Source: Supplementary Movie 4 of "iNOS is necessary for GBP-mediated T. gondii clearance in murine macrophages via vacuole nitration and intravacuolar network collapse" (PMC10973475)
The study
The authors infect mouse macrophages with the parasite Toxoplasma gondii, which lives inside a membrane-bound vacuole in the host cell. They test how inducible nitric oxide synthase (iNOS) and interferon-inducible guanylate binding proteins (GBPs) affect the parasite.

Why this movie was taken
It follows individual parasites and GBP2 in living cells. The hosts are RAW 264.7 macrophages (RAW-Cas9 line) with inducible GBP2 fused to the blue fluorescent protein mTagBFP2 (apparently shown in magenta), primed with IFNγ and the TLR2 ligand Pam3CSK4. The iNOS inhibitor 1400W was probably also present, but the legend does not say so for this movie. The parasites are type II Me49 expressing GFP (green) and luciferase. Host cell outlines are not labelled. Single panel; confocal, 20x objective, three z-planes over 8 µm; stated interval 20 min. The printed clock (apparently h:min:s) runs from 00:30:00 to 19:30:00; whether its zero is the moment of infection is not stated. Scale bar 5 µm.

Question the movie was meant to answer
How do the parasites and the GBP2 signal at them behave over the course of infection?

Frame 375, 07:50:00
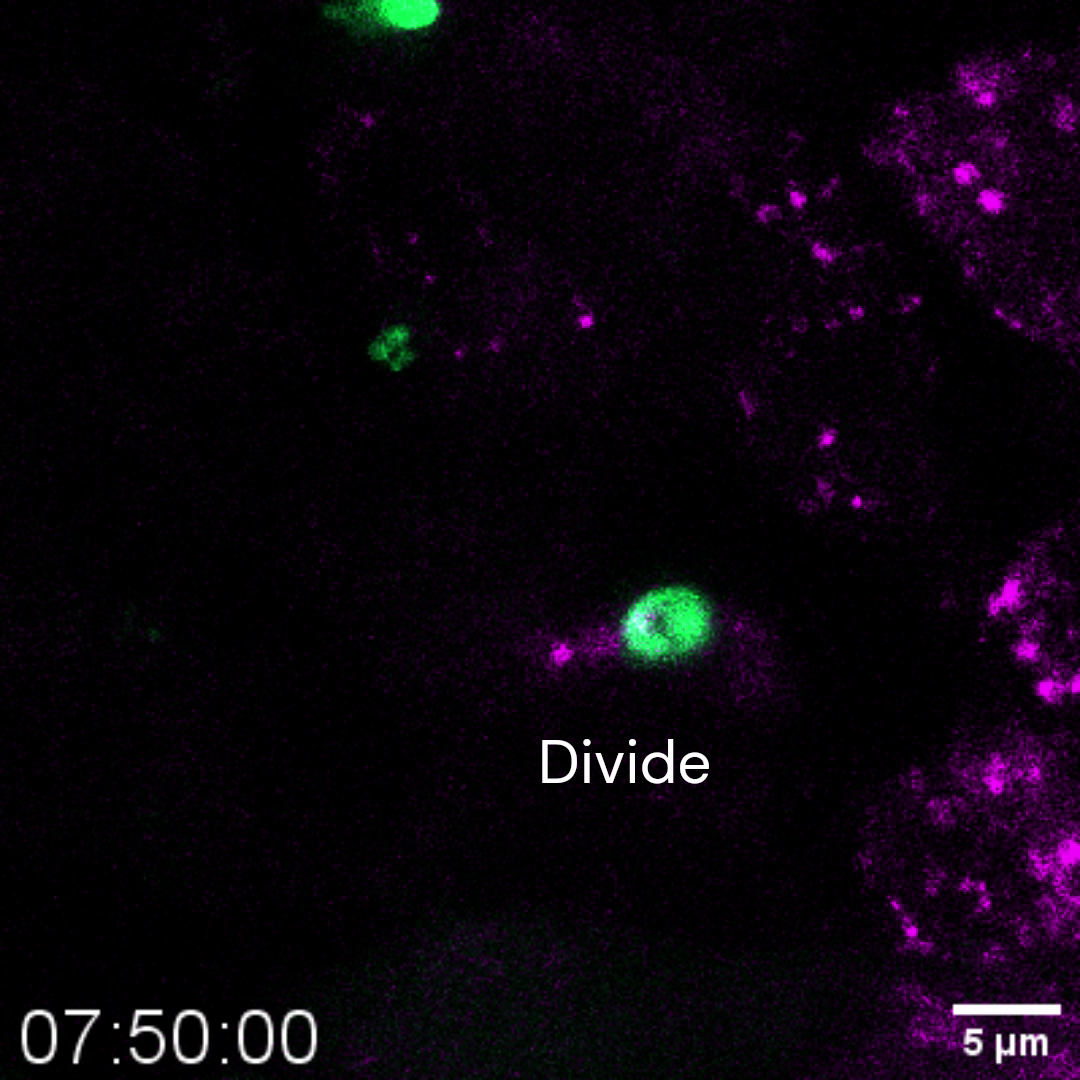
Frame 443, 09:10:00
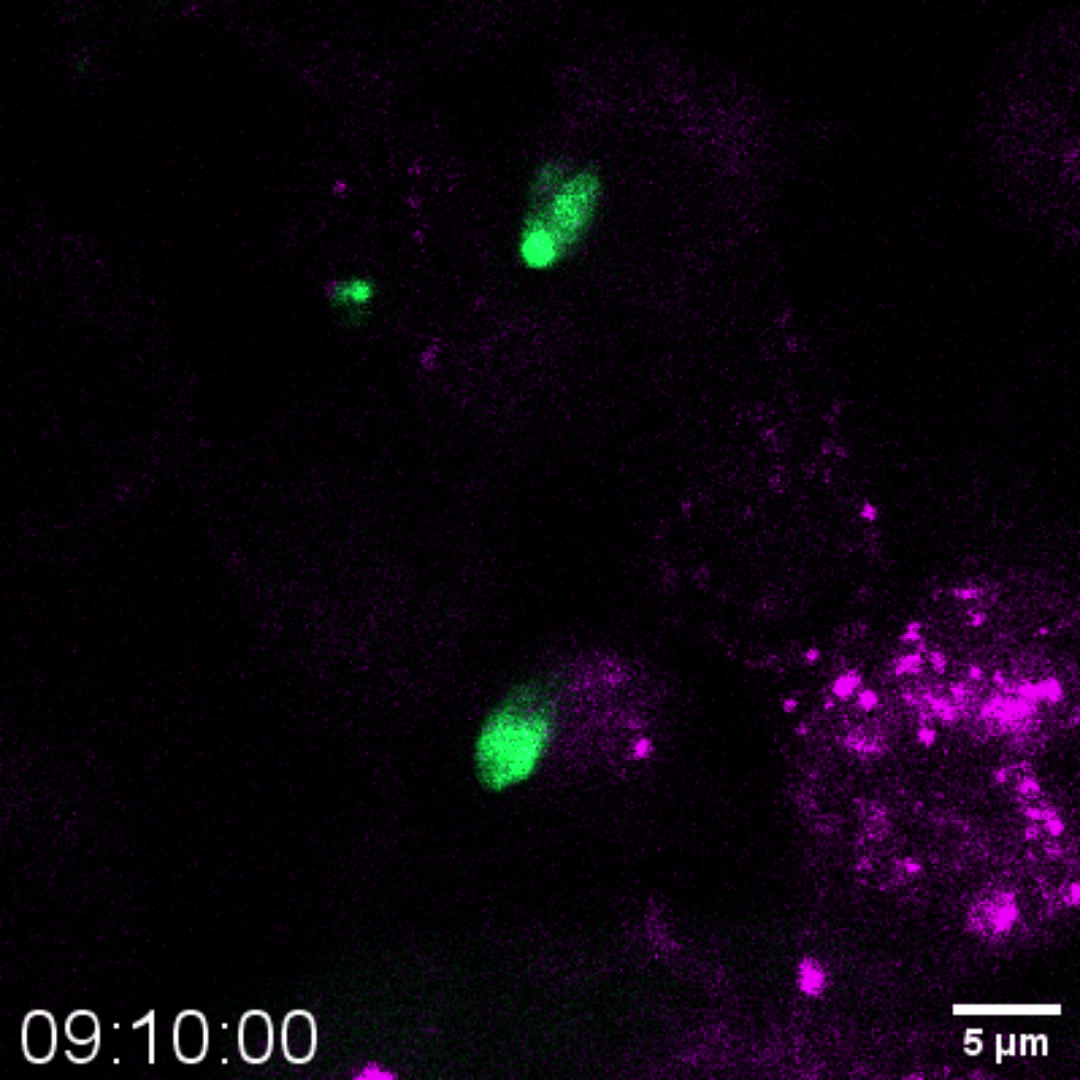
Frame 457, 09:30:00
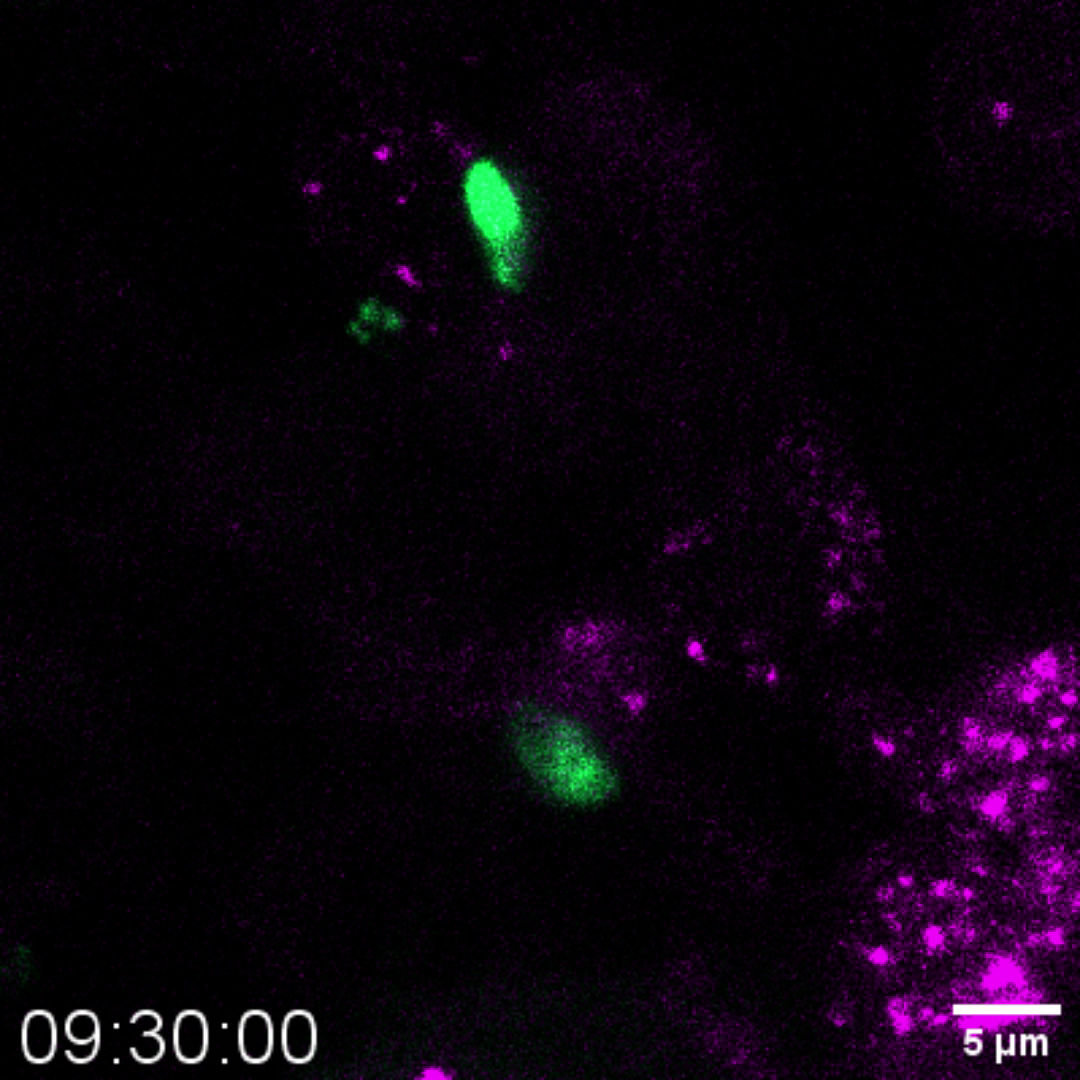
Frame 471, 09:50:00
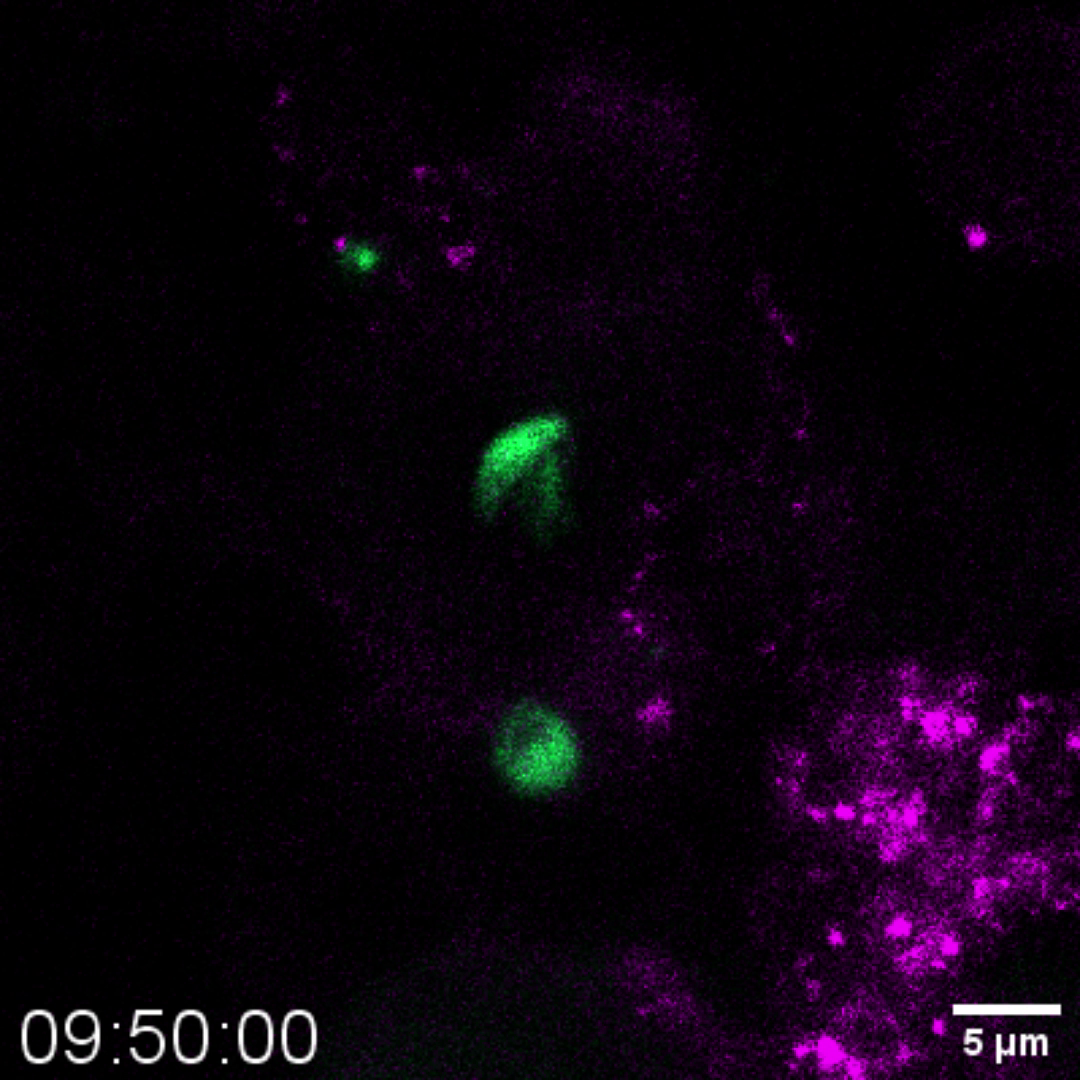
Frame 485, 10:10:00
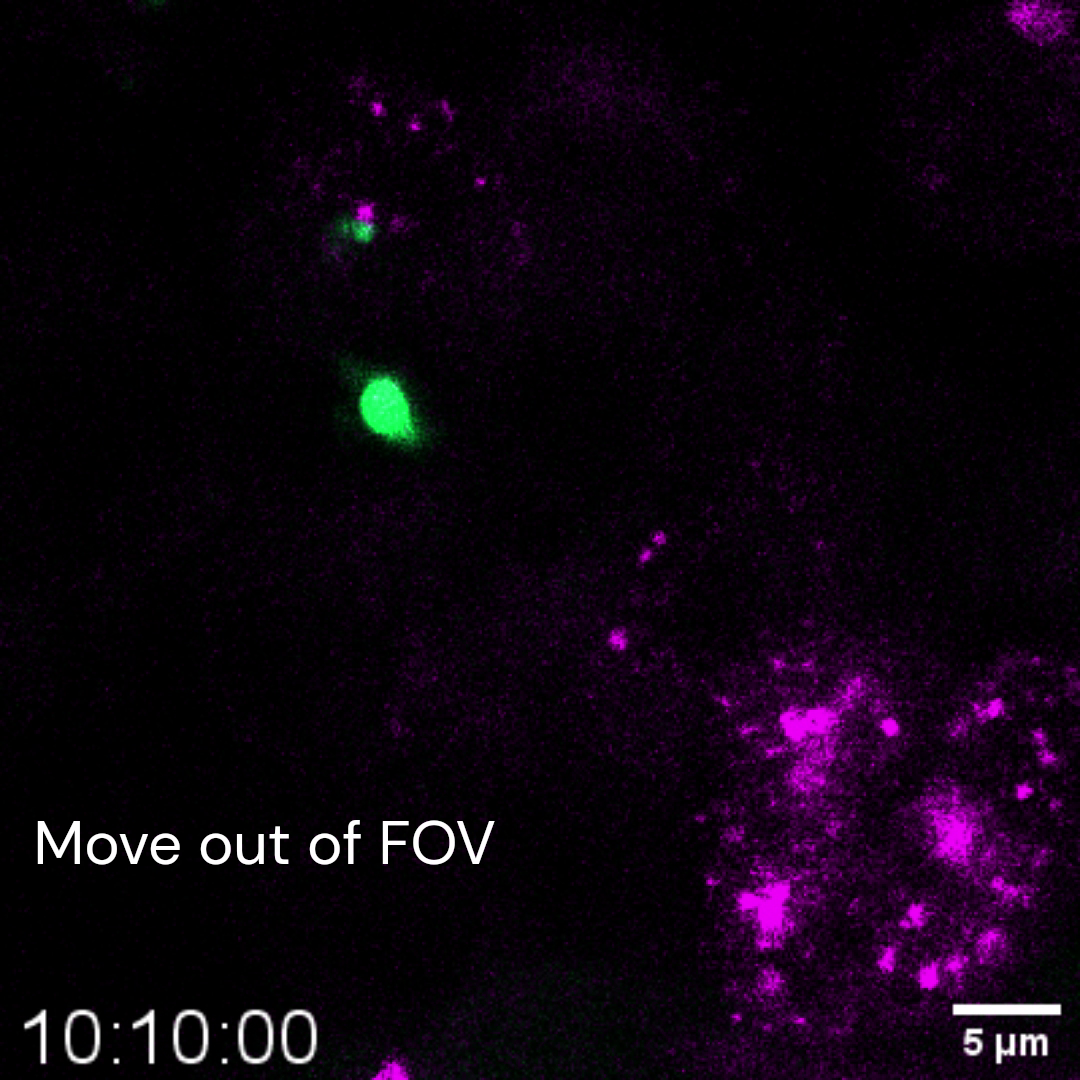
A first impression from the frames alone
Possible unseen killing site: GFP parasites at the lower edge are followed by a persistent dense GBP2 body, then by parasite-shaped, GFP-negative GBP2 bodies. Seen: GFP-filled parasites touch the lower edge near the hazy cell at 07:10 and 08:10. A dense GBP2 body lies near them at 08:10, and one recurs at that edge through much of 08:50 to 13:10. From 13:50 to 15:50 sharp, uniformly filled GBP2 bodies of tachyzoite size, either spindle-shaped or round, occupy the same cell area without obvious GFP. Inference: these may be parasites that were coated and lysed partly outside the field, then kept as GBP2-filled ghosts. The notes described the late bodies but did not link them to the earlier GFP parasites in this place. Identity across the field edge is unproven, and GBP2 aggregates or a second cell remain possible.

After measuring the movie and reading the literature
Parasite-shaped GBP2 bodies without visible parasite fluorescence
Late in the movie one immune cell holds solid, parasite-sized blobs of the defence protein GBP2 with no visible parasite fluorescence, probably dead parasites of the kind the paper already counts as killed, but nothing ties them to the green parasites seen earlier at that edge.

Not testable here: whether the late bodies are parasites at all. No parasite stain, uncropped field or separate z-planes are available, and no body was seen to lose GFP.

When interferon-primed macrophages attack Toxoplasma, GBP2 coats the vacuole; a parasite that then dies loses its GFP and can leave GBP2 behind. The first reader suggested this happened unseen at the lower edge: green parasites, then a dense GBP2 body, then parasite-shaped GBP2 bodies without green.

The late bodies are real, in one cell. From 13:50 to 17:30 at least two smooth, filled bodies change place and outline at each 20-min image. They measure 2.9-4.7 by 1.8-3.2 um; GFP parasites have a median of 4.3 by 2.6 um. A parasite-size and smoothness filter passes 9 of 11 detections in this cell and 6 of 280 elsewhere in the movie, though it was set after seeing them.

The proposed sequence fails. GBP2 is already at the edge at 06:50, about 10 um from the first GFP parasite, and still 7.5 um apart at 08:10. The edge parasites have no measurable coat, while the same measurement finds the coated parasite at 02:30. The edge body disappears around 12:50-13:10. The earlier parasites may simply have left the crop.

'GFP-negative' needs a caveat: strong magenta clips green in this file, so GFP below about 15% of display maximum would be hidden. Full GFP is excluded. Nor is missing green proof of death: living coated parasites lose green for one image in Movies 1 and 3, as hollow rings.

The control is one event. In Movie 1 a coated parasite at 03:40 is a solid 3.9 by 3.2 um body without green at 04:00, and that body supplies 7 of Movie 1's 8 filter hits. GBP2-loaded dead parasites are therefore the best reading, about 60%. Against it, the control body is never as spindle-shaped, most of its views fail the filter, Movie 2 keeps a solid GBP2 remnant beside a living parasite, cells without visible parasites build similar-sized clumps, and intensity profiles do not separate these. Shed coat or aggregate keeps about 30%.

The source paper already reports the class. It equates GFP loss on GBP2-positive vacuoles with lost viability, and Supplementary Fig. 8a,b pictures and plots GBP2-positive, GFP-negative vacuoles, many to 20 h, including with 1400W. Kravets 2016 described mGBP2 inside dead parasites, and several-micron mGBP2 structures without infection. What remains new is only an unannotated neighbouring cell.

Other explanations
1. GBP2 aggregate, or GBP2 left by a shed or escaped vacuole, about 30%. For: Movie 2 keeps a roughly 3 um solid body for over 10 h while its parasite is green (passes the filter in 1 of 64 detections); Movie 1's upper cell has 3-4 um clumps with no GFP parasite in any of the 16 early images viewed or the later samples (1 hit at the first image); right-hand cells in Movie 4 make clumps up to 12 um2, 6 of 280 non-lower-left detections pass. Against: 9 of 11 pass in the lower-left cell, several with pointed ends. 
2. Living or dim parasites with GFP hidden by clipping or in another z-plane, about 10%. For: clipping; two one-image losses of green at living coated parasites. Against: those two are hollow rings, while the bodies are filled in image after image over more than 3 h. 
3. The same parasites as at 07:10-08:10, killed outside the crop: a subset of the best explanation, about 5-10%. Against: timing, separation, no coat. 
4. Editing artefact: rejected. Repeated encoded frames are holds of single images; bodies change at each new 20-min image. 
5. Haze as leaked parasite GFP: not supported. Present at 06:30 before the edge parasites, at about the same level (5-7 units) to the end, and a second cell shows it late.

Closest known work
Nearest: PMC10973475 itself (opened), Supp Fig. 8a,b and Movie 1: same object class. Left as new: only that an unannotated neighbouring cell in Movie 4 contains such bodies. 
PMC4786432, Kravets 2016 (opened, passages): live mGBP2 at ME49 vacuoles; rounding, disruption, then mGBP2 on the parasite membrane; Fig. 9d is described as a dead parasite with mGBP2 in its cytosol, with SAG1 as marker. Differs: MEFs, fixed at 6 h. It also reports mGBP2 vesicle-like structures up to several microns in uninfected IFNg-treated cells, which supports the aggregate rival. 
PMC6974569, mGBP7 2020 (opened, passages): mGBP7 enters the parasite in about 60% of vacuoles, but mGBP2 in the parasite cytosol is called rare, which counts against a GBP2-filled interior as opposed to a dense coat or collapsed vacuole. 
PMC2629126, 2009 (opened, passages): after IRG-driven vacuole rupture, parasites become permeable to host cytosolic fluorescent protein, with rounding beforehand; no GBP2.

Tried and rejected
Dark holes in the green haze as proof of GFP exclusion: rejected, explained by colour-matrix clipping. Edge body as a product of the edge parasites: rejected, GBP2 is there at 06:50 and apart from GFP. Haze as leaked GFP: rejected. Core/rim intensity to separate ghost from aggregate: does not separate. Size plus solidity filter: favours the parasite reading but was set post hoc, misses most views of the known killed body and admits some aggregates and one shed remnant. Treating 13:50-15:30 and 15:50-17:30 as one object: not assured, thickness falls from about 3 to 2 um and a second body is present at 15:50. Absence of green as a death test: fails in two single images of living coated parasites.

